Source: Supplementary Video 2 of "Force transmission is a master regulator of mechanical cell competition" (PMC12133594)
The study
The authors culture mixtures of cells that differ in cell-cell adhesion, mainly in the adhesion protein E-cadherin (E-cad), and measure forces, cell loss and the area each population occupies. They use patient-derived breast tumour cells and epithelial cell lines.

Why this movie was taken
It repeats an observation on tumour cells with material from a second patient. The cells come from a xenograft of a human triple-negative metaplastic breast cancer, plated as small tumour pieces on a fibronectin-coated dish. Such tumours contain epithelial cells (E-cad+, vimentin-) and mesenchymal cells (E-cad-, vimentin+). The caption says E-cad+ cells are surrounded by E-cad- cells. Single panel, phase contrast only: no fluorescent marker, and no outline of the populations in the frames seen. The paper's methods say that, in phase contrast, cells extruded from a layer appear as bright spheres; dividing cells can also round up. One frame per 10 min; printed clock from 0 to 24 hours. Scale bar 200 µm.

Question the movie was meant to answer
What happens over time to the two populations, and to the border between them, when they share one layer?

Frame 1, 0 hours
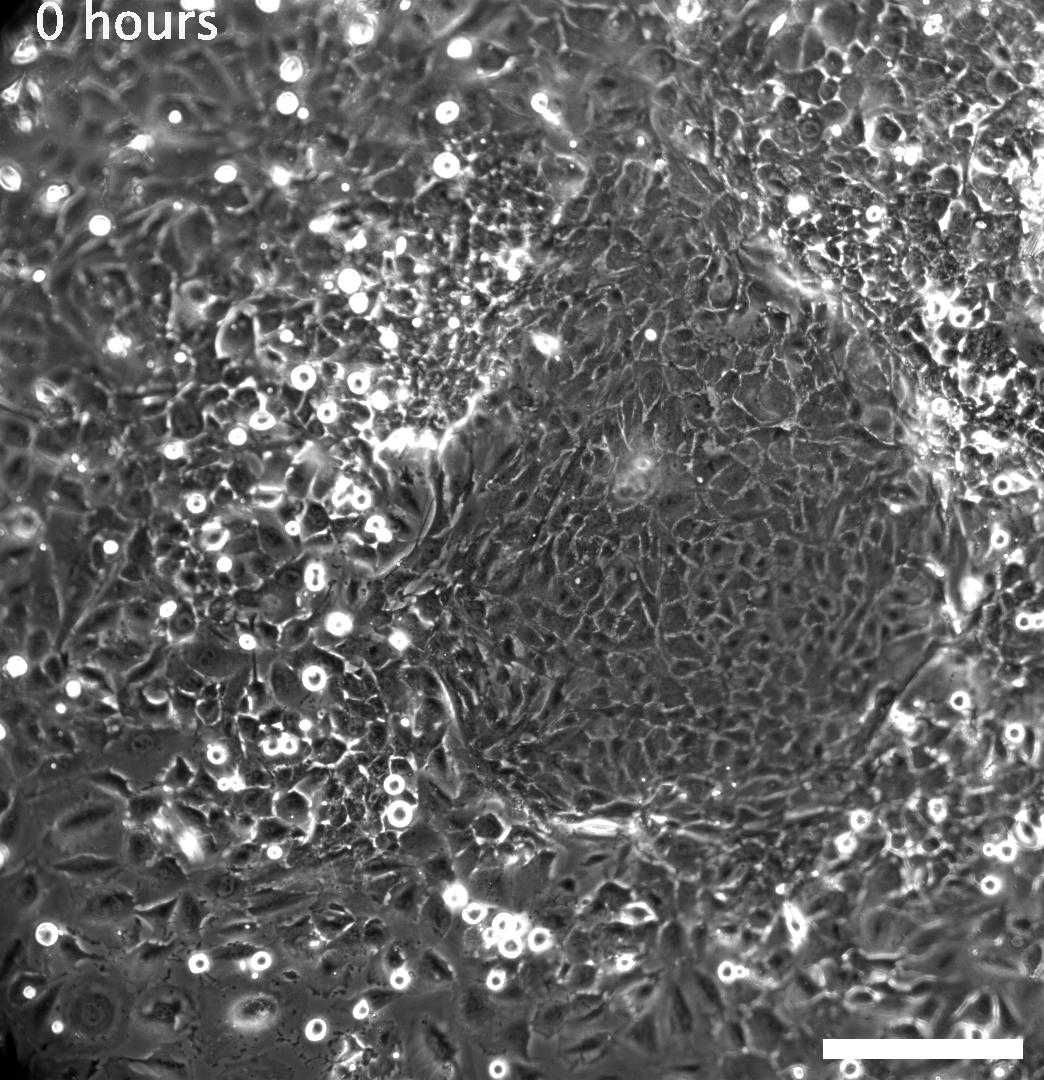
Two populations from one metaplastic breast tumour share a single layer here, and the experiment asks whether the difference in their adhesion decides which one keeps its ground. In epithelia generally, E-cadherin joins neighbouring cells and, through catenins, couples their actomyosin, so tension passes across the sheet; mesenchymal cells lack this link and rely more on their grip on the matrix, here fibronectin. A layer sheds cells by extrusion and replaces them by division, so a border can move through migration, pushing or pulling, or unequal loss and growth.

At the start, a cohesive island roughly 530 by 620 µm, with small, flat, tightly apposed polygonal cells, is enclosed by a more disordered population. From its morphology and the caption, the island is probably the E-cad+ population, though nothing here labels it. The surrounding cells range from crowded and granular beside the island to large and well spread farther away. Elongated cells and bright ridges lie along much of the border, suggesting compression, tension or overlap there.

Rounded cells are numerous outside the island and scarce on it. Many may be extruded or dying, but a dumbbell-shaped pair near the border looks like a division, and one frame cannot give rates of loss.

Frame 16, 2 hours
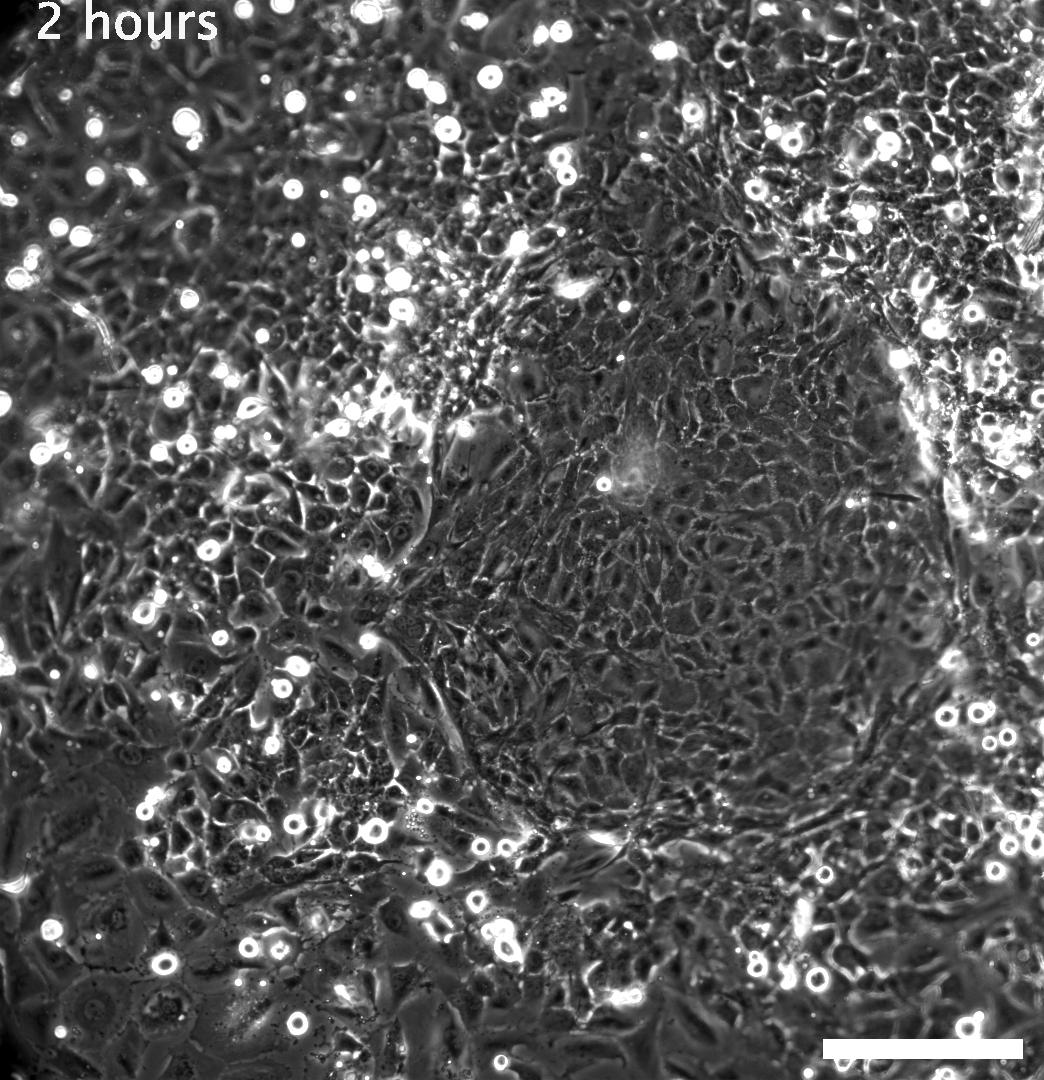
The island is already spreading, slowly and as one sheet: over these two and a half hours its top, right and lower edges creep outward by about 5–10 µm and its area grows by roughly 4–5%, while the left tip stays put. Its polygonal cells keep their contacts as they move, so this is collective spreading and not cells leaving the edge. Elongated cells still line much of the border, which would fit tension there, though shape alone does not measure it.

The more conspicuous activity is outside. Rounded cells keep appearing and vanishing in the surrounding layer, and new ones gather by the granular, crowded zone along the island's upper left flank. Below that zone, an early cluster of rounded cells gives way to a continuous layer of polygonal cells, so they detached or moved on, or respread after division. The surrounding cells are thus not uniformly mesenchymal in shape, and shape alone is weaker evidence of identity than I suggested. The island gains one lasting rounded cell, so turnover looks lopsided, probably reflecting extrusion or death outside.

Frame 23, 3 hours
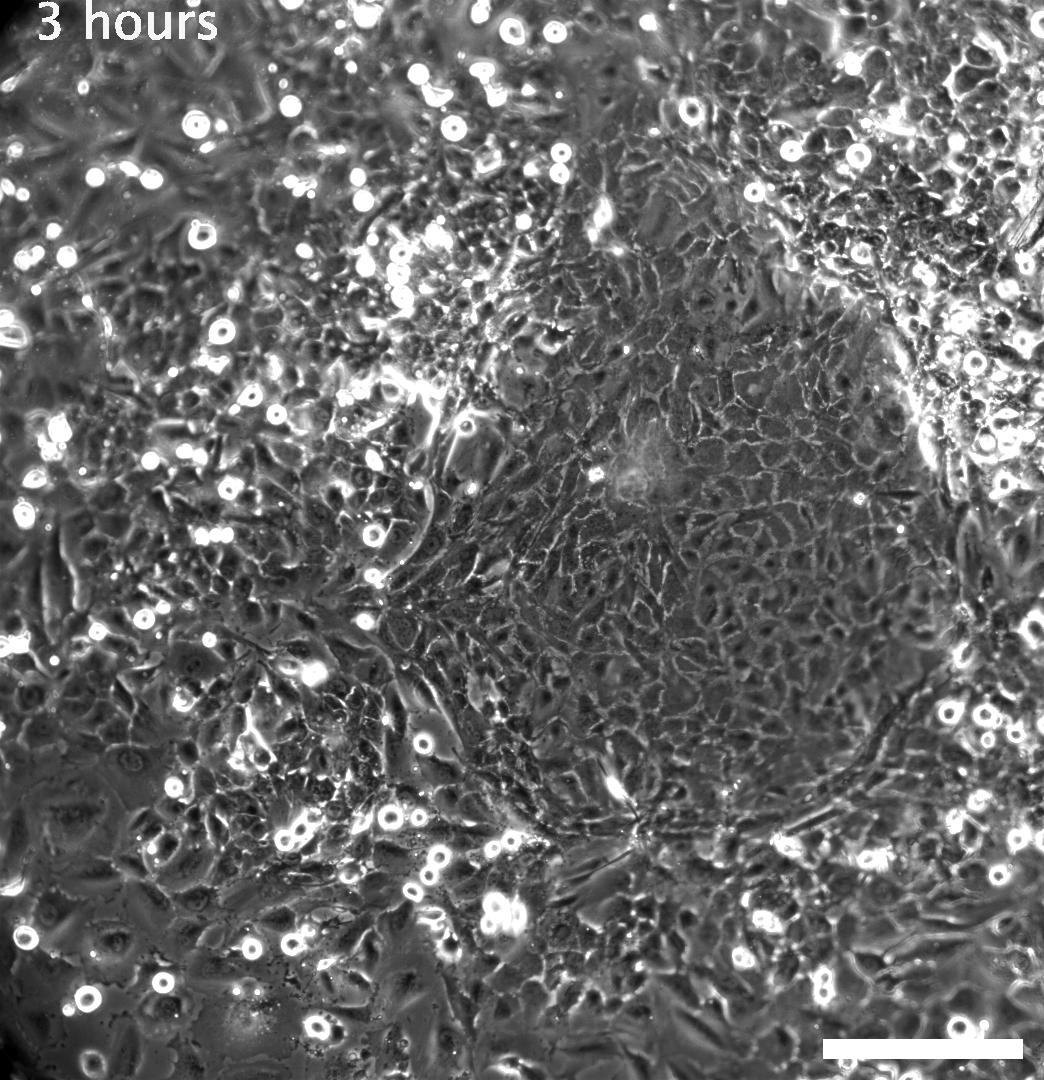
The island gains a little more ground, about 2–3% in area, while the surrounding layer keeps losing cells and rearranging. Its top, right and left edges move by only a few micrometres. Along its lower edge, elongated cells now form a smoother, more continuous arc. They may be aligning along a contractile edge or under compression; their shape cannot tell which. One bright, slender cell about 50 µm long, which had lain along this edge, swings off it and points into the island with a thin process ahead, so it is probably crawling in among or over the island cells.

Outside the left flank, one rounded cell persists through most of the interval, stretches into a dumbbell, then becomes a row of more than two small bright bodies. A normal division gives two daughters, so this is probably apoptotic fragmentation, although neighbouring rounded cells could mimic it. Nearby, bright polygonal outlines become flatter and less distinct, suggesting that neighbours spread as space opens, or a change of focus. Another rounded cell emerges beside the left border.

At the top, a bright cell moves about 70–80 µm along the island's edge, far faster than the border itself, so single-cell motility and the slow spreading of the sheet are separate processes.

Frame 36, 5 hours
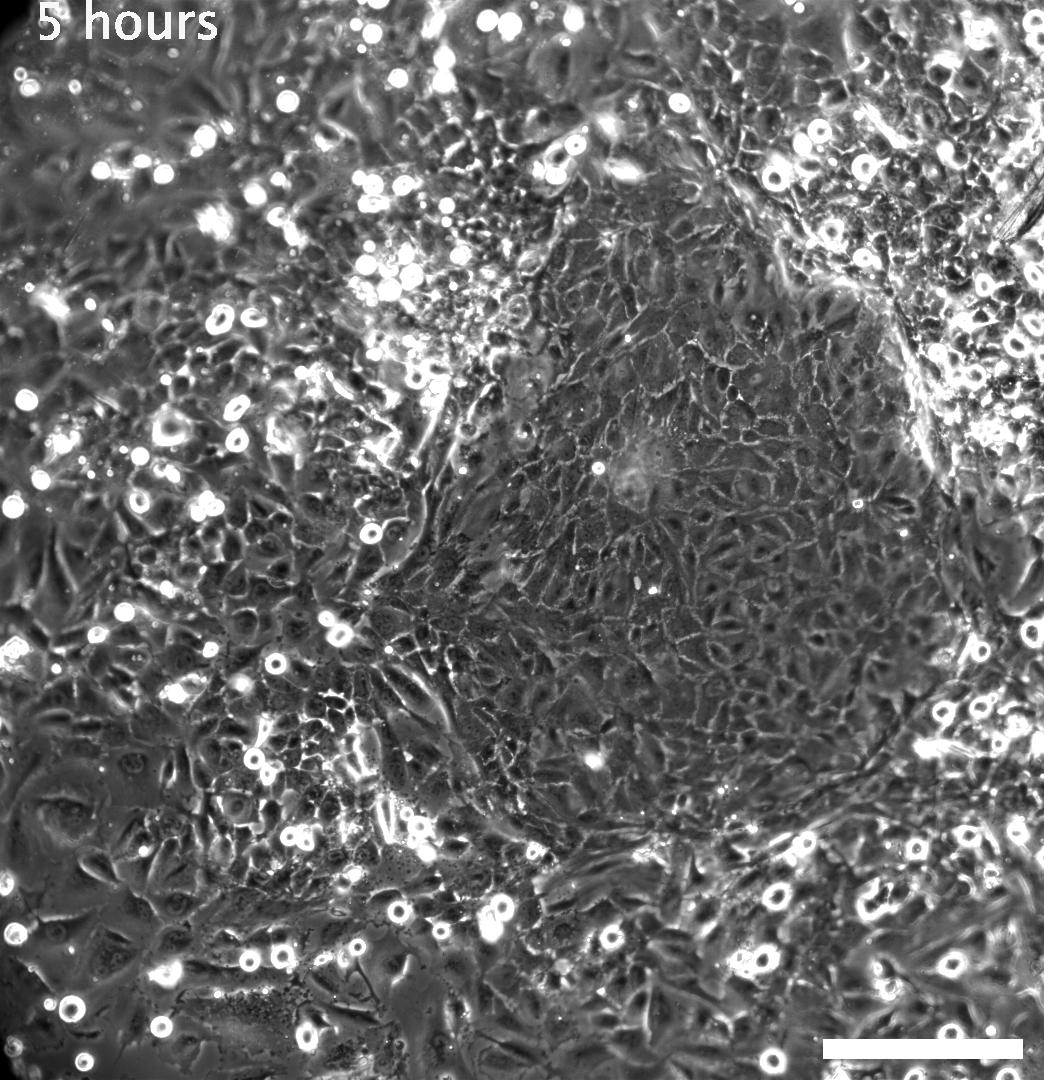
The island keeps spreading, by about 4% in area over two hours, with its left tip and top moving roughly 12 µm and its other edges 5–10 µm, while crowding and shedding build up outside. The border also becomes more sharply organised. Along the upper-left flank, elongated cells draw into a tighter, more parallel bundle, and along the upper-right edge they form a more continuous ridge. Both could reflect cells aligning under edge tension or being compressed from either side.

In the granular zone beyond the upper-left flank, rounded cells gather progressively into a dense cluster, probably extruded or dying cells that remain attached. Farther out, a cell stays round for most of the interval and then becomes an irregular, blebbed mass, which favours death over a normal mitosis. The suspected apoptotic fragments from the last note dwindle and disappear, supporting that reading, but the rounded cell beside them becomes a touching pair, so division may be occurring here too.

The island is not exempt from turnover: near its centre, bright radiating outlines appear and resolve into two small bodies, probably one extruded or dying cell. In its lower part, the slender cell that came off the border withdraws its process and contracts into a sphere by the end of the interval.

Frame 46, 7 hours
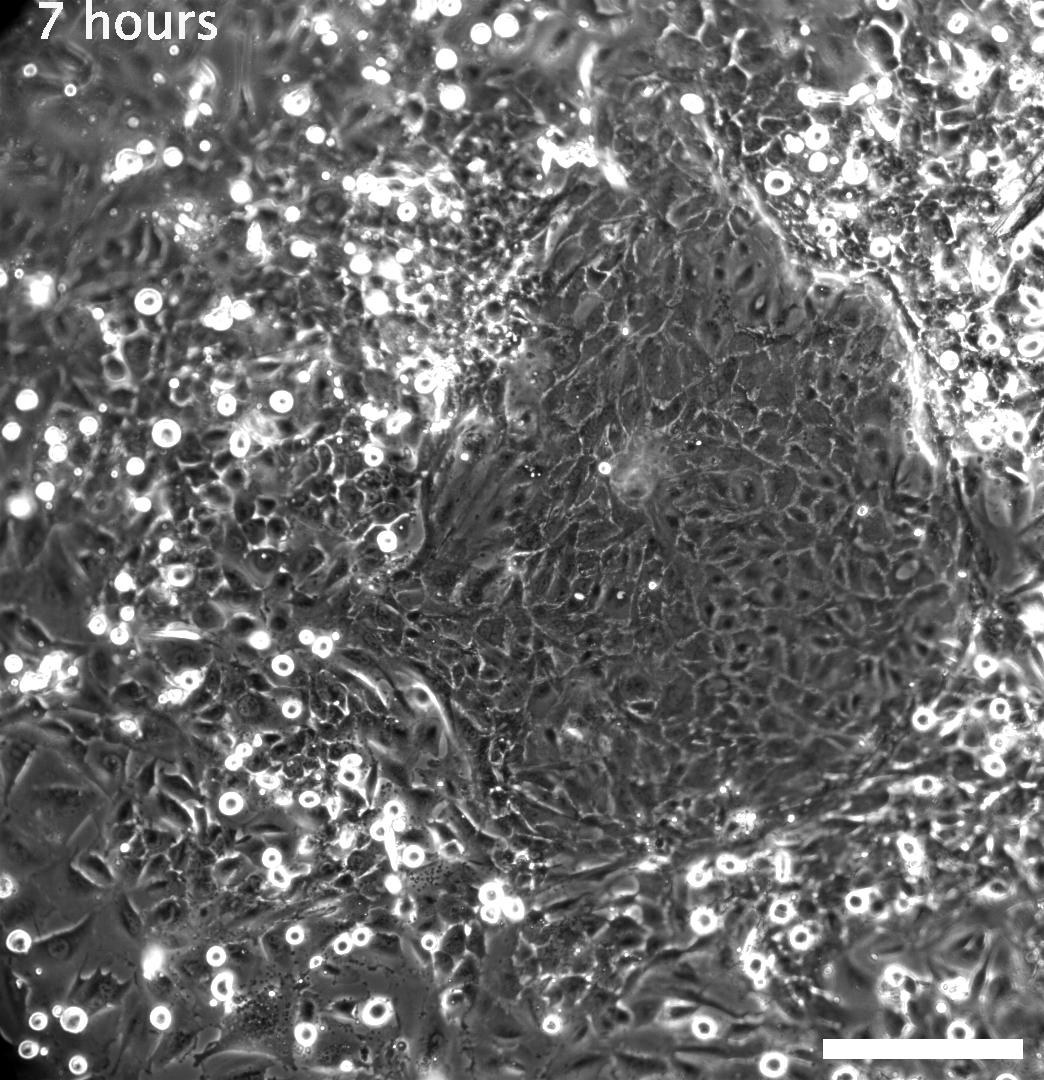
The island gains another 2–3% in area, and its border behaves differently along its length. On the left flank, the elongated bundle I read as sharpening thins out, so that tightening was not lasting there. Broad, flat cells now fan toward this edge, and its upper part lies perhaps 20 µm farther out. Local spreading by island cells into freed space is one explanation; a relaxing or lifting bundle is another. Along the upper right, the ridge instead becomes more continuous with little net displacement, so sharpening does not require advance.

Outside, the dense upper-left cluster breaks up, leaving scattered spheres and small bodies, probably through detachment and fragmentation. Farther left, two neighbouring rounded cells collapse into a persistent blebbed mass, favouring death, while a large rounded cell stays round throughout, consistent with extrusion or mitotic arrest.

In the lower island, the sphere formed from the slender border cell moves roughly 35 µm deeper, stays round for more than an hour, then shrinks to a bright crescent. Because it arrived from the edge and never yields two daughters, mitosis is unlikely; it is probably loosely attached, dying or being enclosed by island cells.

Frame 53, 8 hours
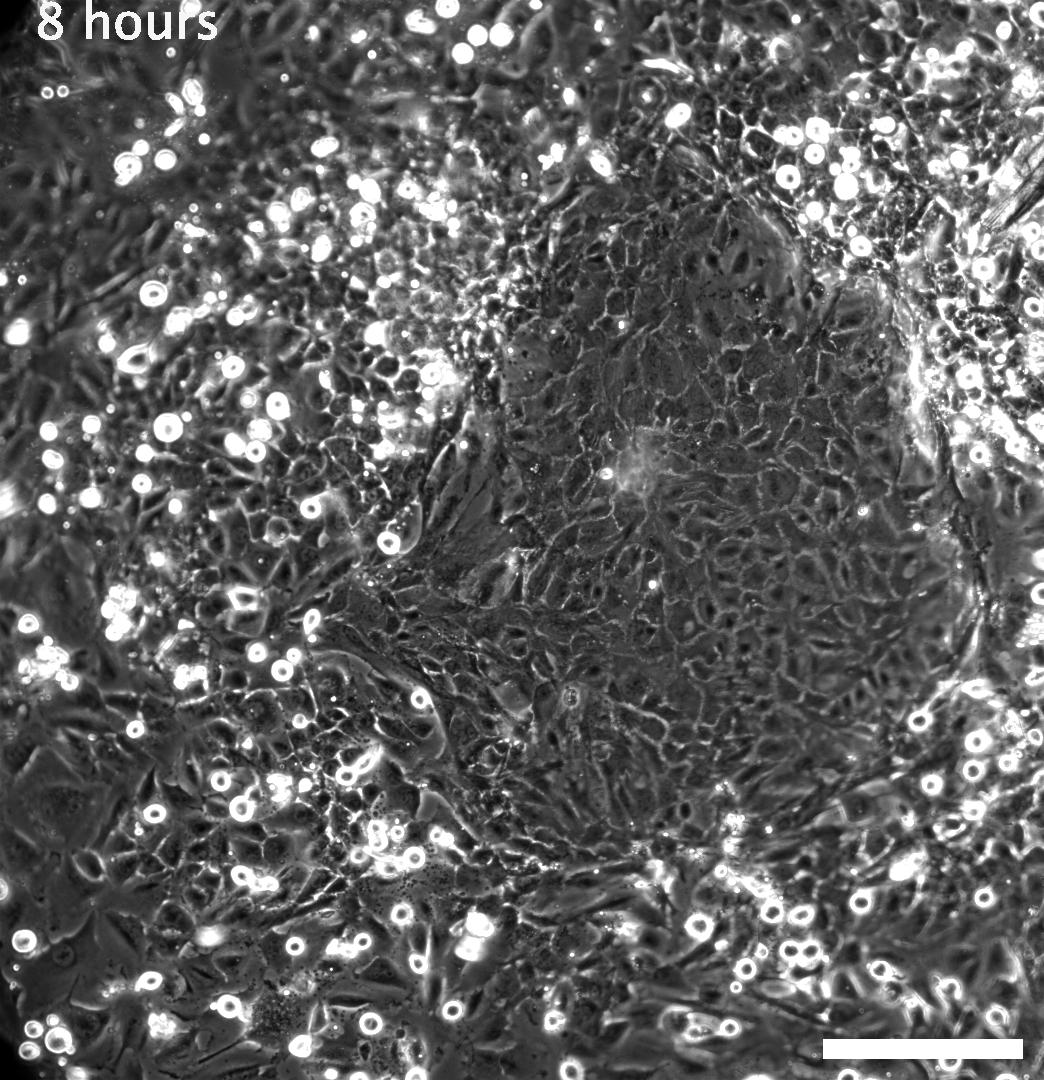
The island gains about 2% in area, mainly at its lower edge, while the outside layer keeps turning over. Bands of elongated cells are again distinct along the left flank and now also along the lower right edge. The thinning I noted on the left was therefore not lasting release of the border. The upper-right ridge looks weaker, but this and the clearer polygonal outlines in the granular zone appear abruptly, so a focus change may contribute.

Farther left, a few adjoining spheres persist and then become a blebbed mass, favouring death. Nearer the border another cell rounds and stays round, and the large sphere I followed earlier still has not divided or respread, making ordinary mitosis less likely.

In the lower island, the bright crescent smears out within about 20 minutes, and a compact granular body then sits about 40 µm farther in, ringed by intact neighbours, and remains. It is probably the same cell from the border, now dying or engulfed, although the smear leaves its continuity uncertain. Two small bodies disappear from the island's centre-left, probably detached fragments, leaving the sheet intact beneath.

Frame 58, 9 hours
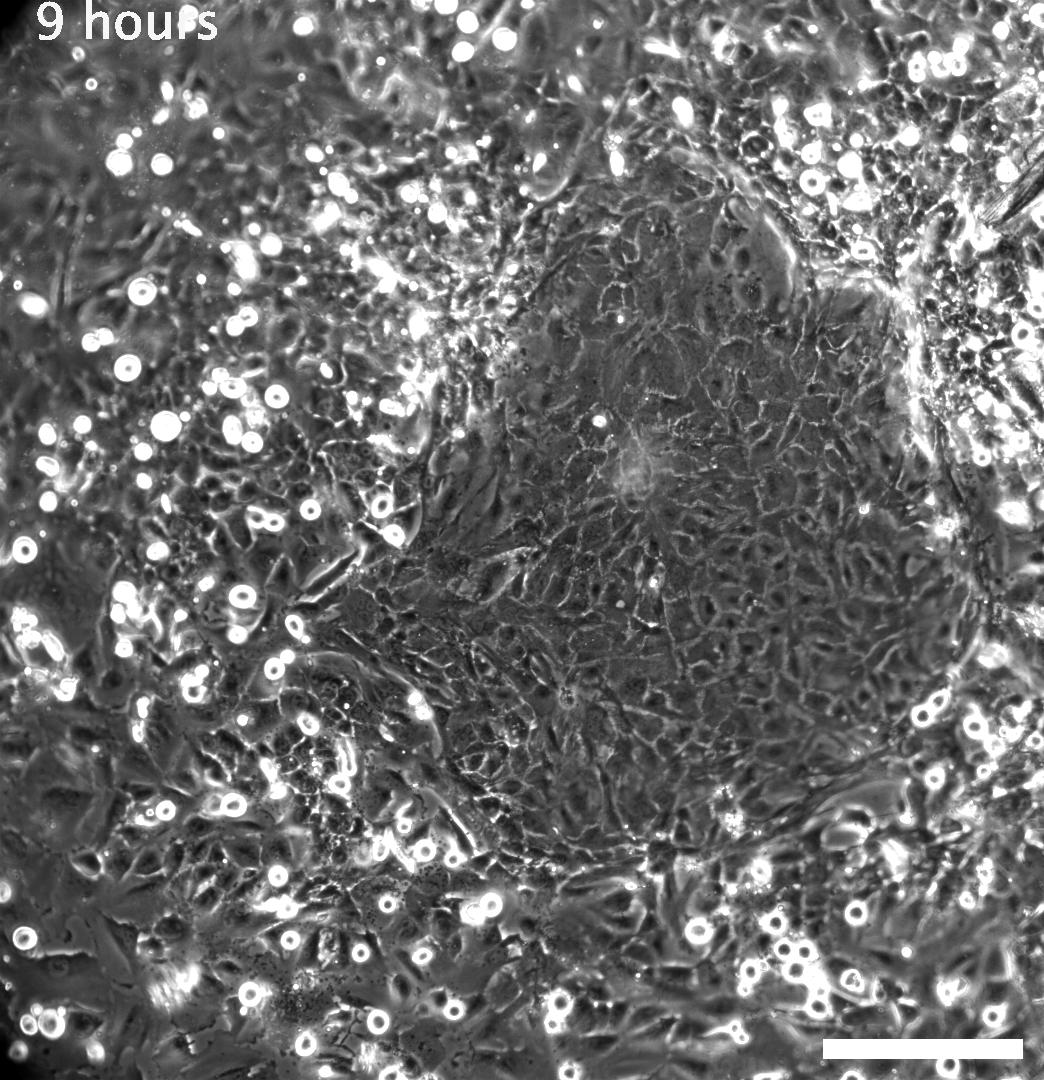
The island spreads by a further 1–2% while the surrounding layer both renews and loses cells. Near the left flank, a cell embedded among polygonal neighbours rounds up and within under an hour becomes two similar, adjoining rounded bodies, so this is probably a division. Round shapes outside therefore cannot be counted simply as losses. Two irregular cells also become smooth spheres, and another rounds beside the border. These could be entering mitosis or leaving the layer. The large sphere farther out remains undivided, still favouring extrusion or arrest.

A slender, bright-edged cell appears just outside the left tip, pointing toward the island, perhaps elongating or lifting. The upper-right ridge is crisp again, so its earlier weakening was not lasting release.

In the lower island, the granular body becomes less distinct as outlines radiate around it, which would fit neighbours closing around a dying or engulfed cell. A small bright body shifts roughly 50 µm above the largely intact sheet, probably loose.

